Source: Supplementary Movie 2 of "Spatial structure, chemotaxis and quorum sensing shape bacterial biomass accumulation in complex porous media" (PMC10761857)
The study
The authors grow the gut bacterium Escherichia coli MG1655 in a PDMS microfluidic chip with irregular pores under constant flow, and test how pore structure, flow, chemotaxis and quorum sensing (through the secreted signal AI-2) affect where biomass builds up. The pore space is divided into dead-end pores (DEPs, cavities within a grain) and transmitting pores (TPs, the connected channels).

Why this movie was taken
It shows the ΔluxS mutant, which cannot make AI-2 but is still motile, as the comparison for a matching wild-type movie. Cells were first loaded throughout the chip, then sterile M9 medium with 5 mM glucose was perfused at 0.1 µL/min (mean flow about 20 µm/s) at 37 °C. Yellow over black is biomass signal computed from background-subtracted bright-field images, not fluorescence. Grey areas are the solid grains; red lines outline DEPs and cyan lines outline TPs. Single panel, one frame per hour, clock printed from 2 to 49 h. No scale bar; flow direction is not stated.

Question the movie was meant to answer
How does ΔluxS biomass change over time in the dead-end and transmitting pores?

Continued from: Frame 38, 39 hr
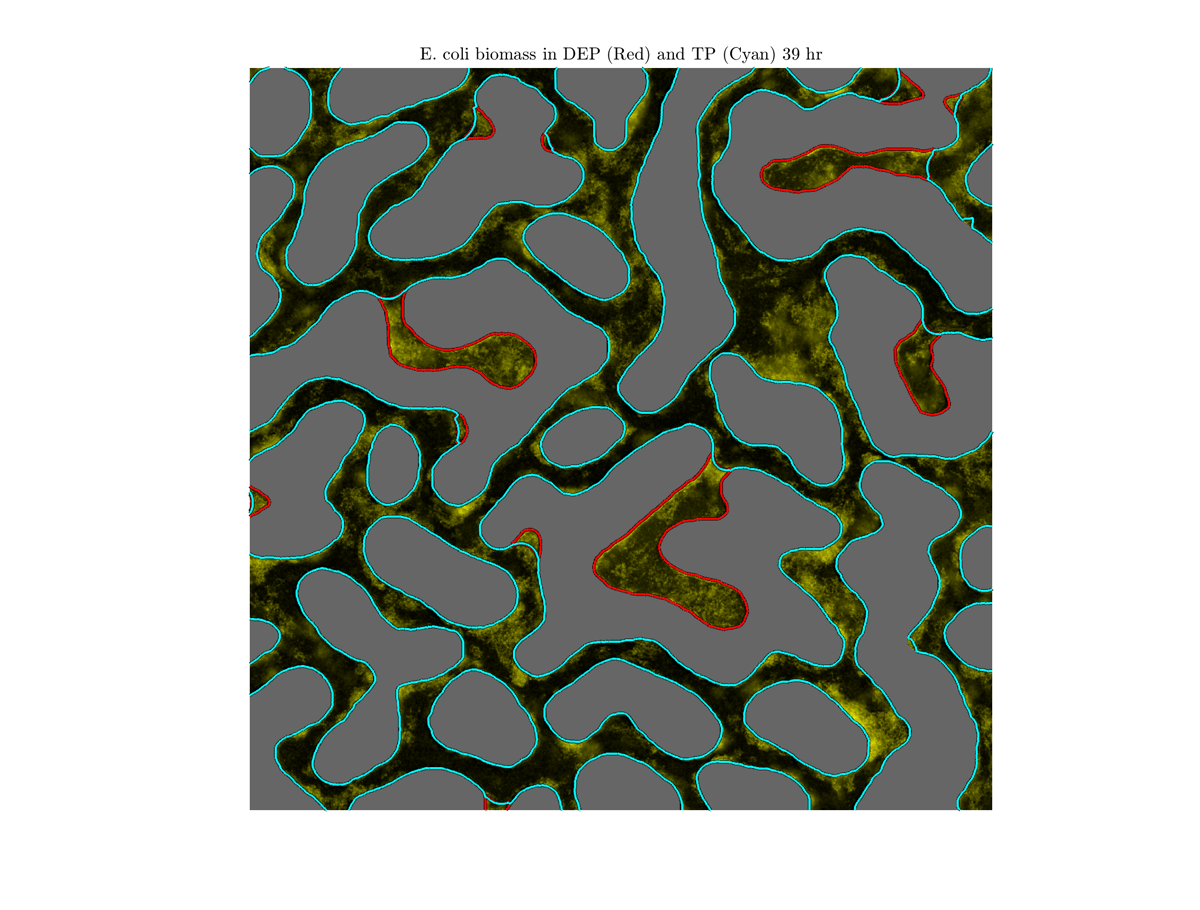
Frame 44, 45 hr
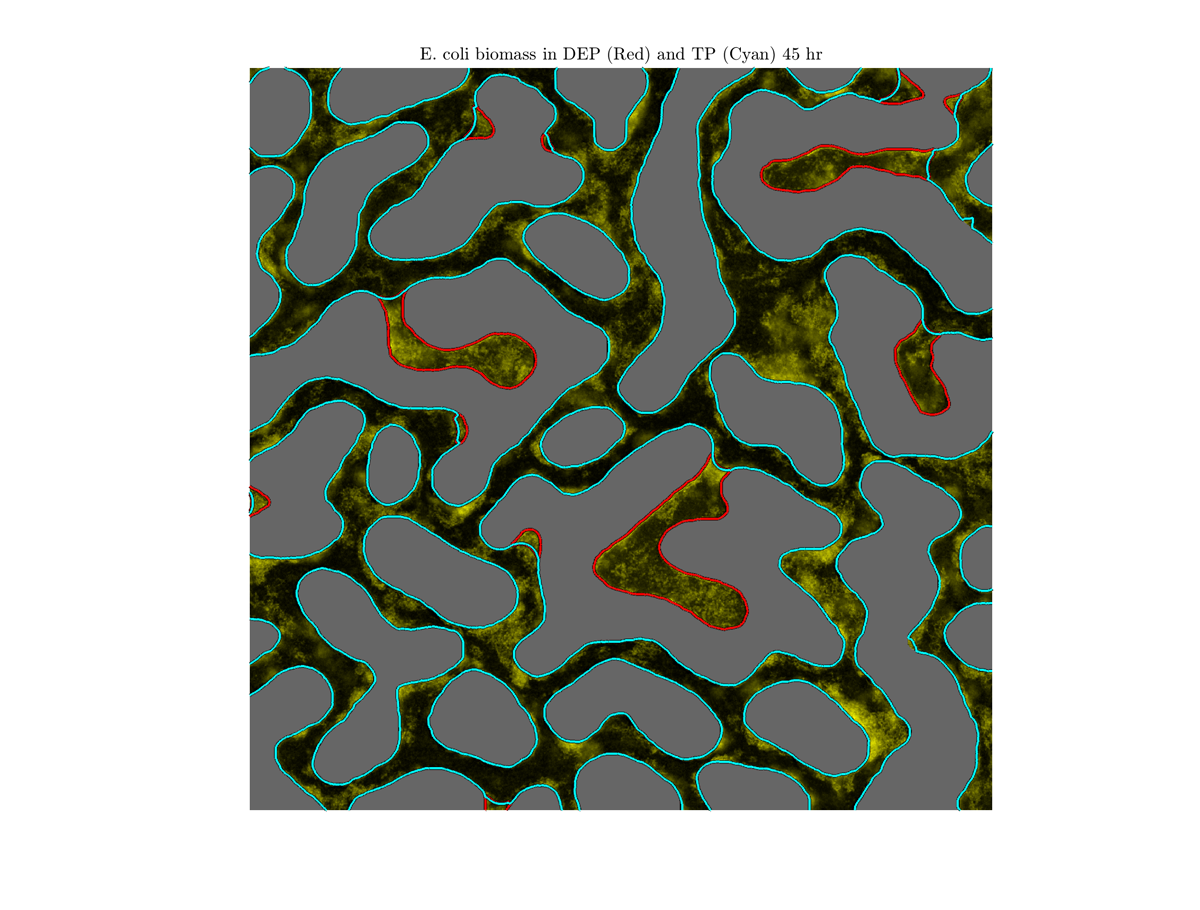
The ΔluxS population is approaching a plateau but has not reached it: from 39 to 45 h the dead-end pores gain about 5% and the transmitting pores about 9%. The large attached clumps in the wide junction, in the recess beside the central grain and along the lower-right grain keep their outlines. The bent cavity keeps its dense mouth and grainy fill.

Small pieces do come and go in the channels. In the passage right of the central grain, a small bright fleck that had built up beyond a narrow throat loses about 40% of its signal between 39 and 41 h; nearer that grain, a small aggregate settles on a wall at 42 h. These look like fragments being shed and caught by the flow, so turnover is real at the margins even though the large clumps hold.

One likely reason the overall pattern is so stable is that the clumps never bridge the narrow throats. With those passages still nearly empty, flow is probably not being rerouted, so shear and glucose delivery at each clump should change little. Whether the residents divide slowly or replace lost daughters remains unresolved. Without AI-2, the cavities show no late gathering of cells, whereas the matching wild type's cavities are by now densely packed.

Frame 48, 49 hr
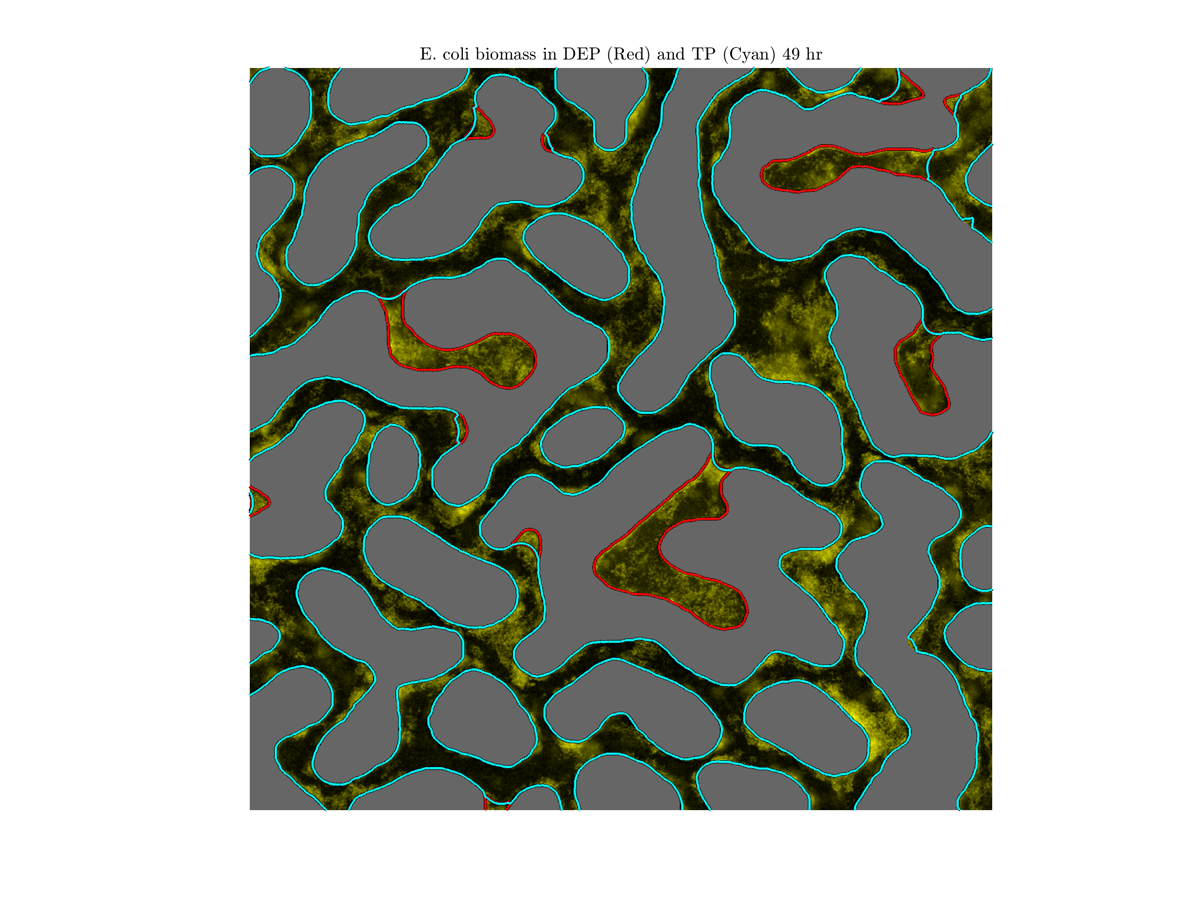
The ΔluxS population ends the movie still gaining very slowly, by about 5% in both compartments from 45 to 49 h. The clump under the rounded grain tip left of the central grain, among the densest in the channels, does not break away, but a few tiny aggregates appear beside it in the adjoining throat at 48 and 49 h. The wall aggregate that had lodged right of the central grain is gone at 46 h, when another appears farther along the same wall and is gone by 49 h. Fragments are probably being released and caught again while the main clumps stay put.

The run as a whole shows two modes of settlement without AI-2. The dead-end pores filled early, stalled and then thickened slowly, consistent with retained growth under diffusive limits; the club-shaped cavity left of centre stays populated to its closed end but is densest near its mouth. In the transmitting pores, attached cells kept gaining yet stopped short of clogging the throats. Cavities remain denser on average, but the channels hold most of the total. The matching wild type does the opposite, with densely packed cavities and nearly empty channels, so AI-2-guided swimming is a good candidate. However, LuxS loss also alters methyl metabolism and has been found to lower motility (PMC5056481), so added AI-2 would be the sharper test.

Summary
Motile ΔluxS *E. coli* live in two connected habitats. Flow through the transmitting pores should renew glucose but remove cells; dead-end pores should retain cells but receive glucose mainly by diffusion. Neither held detectable biomass from 2 to about 11 h, although cells were probably dividing below the detection limit. A faint rise from 12 h was equal at first, but by 14 h the cavities were slightly ahead, and by 20 h they were filled to their closed ends at more than twice the channel average, while channel cells formed scattered clumps. From 21 to 27 h the cavities stopped gaining on average and rearranged: the bent cavity thinned in its middle and became denser at its mouth and closed end, and by 24 h the cavity pattern was nearly fixed. Channel clumps kept gaining in place. From 27 to 49 h both compartments thickened slowly and ever more slowly, with large clumps fixed, small fragments occasionally lost or caught, and narrow throats nearly empty. Diffusive supply probably limits cavity residents; attached channel cells probably either grow slowly or lose daughters to flow.

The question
Without AI-2, biomass is undetectable until about 11 h, rises steeply to 21 h, then slows. The dead-end pores lead from 14 h, stall between 21 and 27 h, and gain about a third more by 49 h. The transmitting pores lag but never stall, gaining nearly half from 27 to 49 h. At 49 h the average cavity signal is about 1.5 times that of the channels, down from about 2.2 times at 20 h; because channels occupy far more area, they hold about five times the total. The densest channel clumps exceed the average cavity fill. The matching wild-type movie differs mainly after 27 h: its cavities become densely packed, at least fifteen times the channel signal by about 48 h, while its channels stay nearly empty. AI-2 loss thus removes the late cavity concentration, not the early filling. This compares one movie per strain, dense biomass may not scale with signal, and LuxS loss also affects methyl metabolism and can lower motility (PMC5056481).

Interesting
1. The mutant keeps more biomass in the channels than the wild type throughout growth, not only less in the cavities. In companion phase-contrast movies, the mutant's channel is at least as crowded as its cavity at 7 h, whereas the wild type's cavity is more than three times as crowded as its channel. Loss of attraction toward cavities or altered attachment or motility could explain it. I am fairly sure of the difference, not the cause. Added AI-2 and an *lsrB* mutant would help.

2. Clump outlines and nearly all their texture persist from 27 to 49 h while their signal rises by about 40–50%. Cells may grow slowly in place or shed daughters only from the surface, or image contrast may have shifted slowly. The persistence is clear; the growth state is not. A diluting fluorescent protein and effluent cell counts would test it.

3. The bent and club-shaped cavities become densest near their mouths, visibly from about 21 h in the bent one; at 49 h the bent cavity's mouth is nearly twice as dense as its middle. In the wild type, the mouths of the club-shaped and upper-right cavities instead fill last. Better glucose or oxygen supply at the mouth, or capture of cells from the channel, are possible. I am fairly sure of the pattern. Oxygen sensing, varied glucose, and differently labelled cells added through the flow would help.

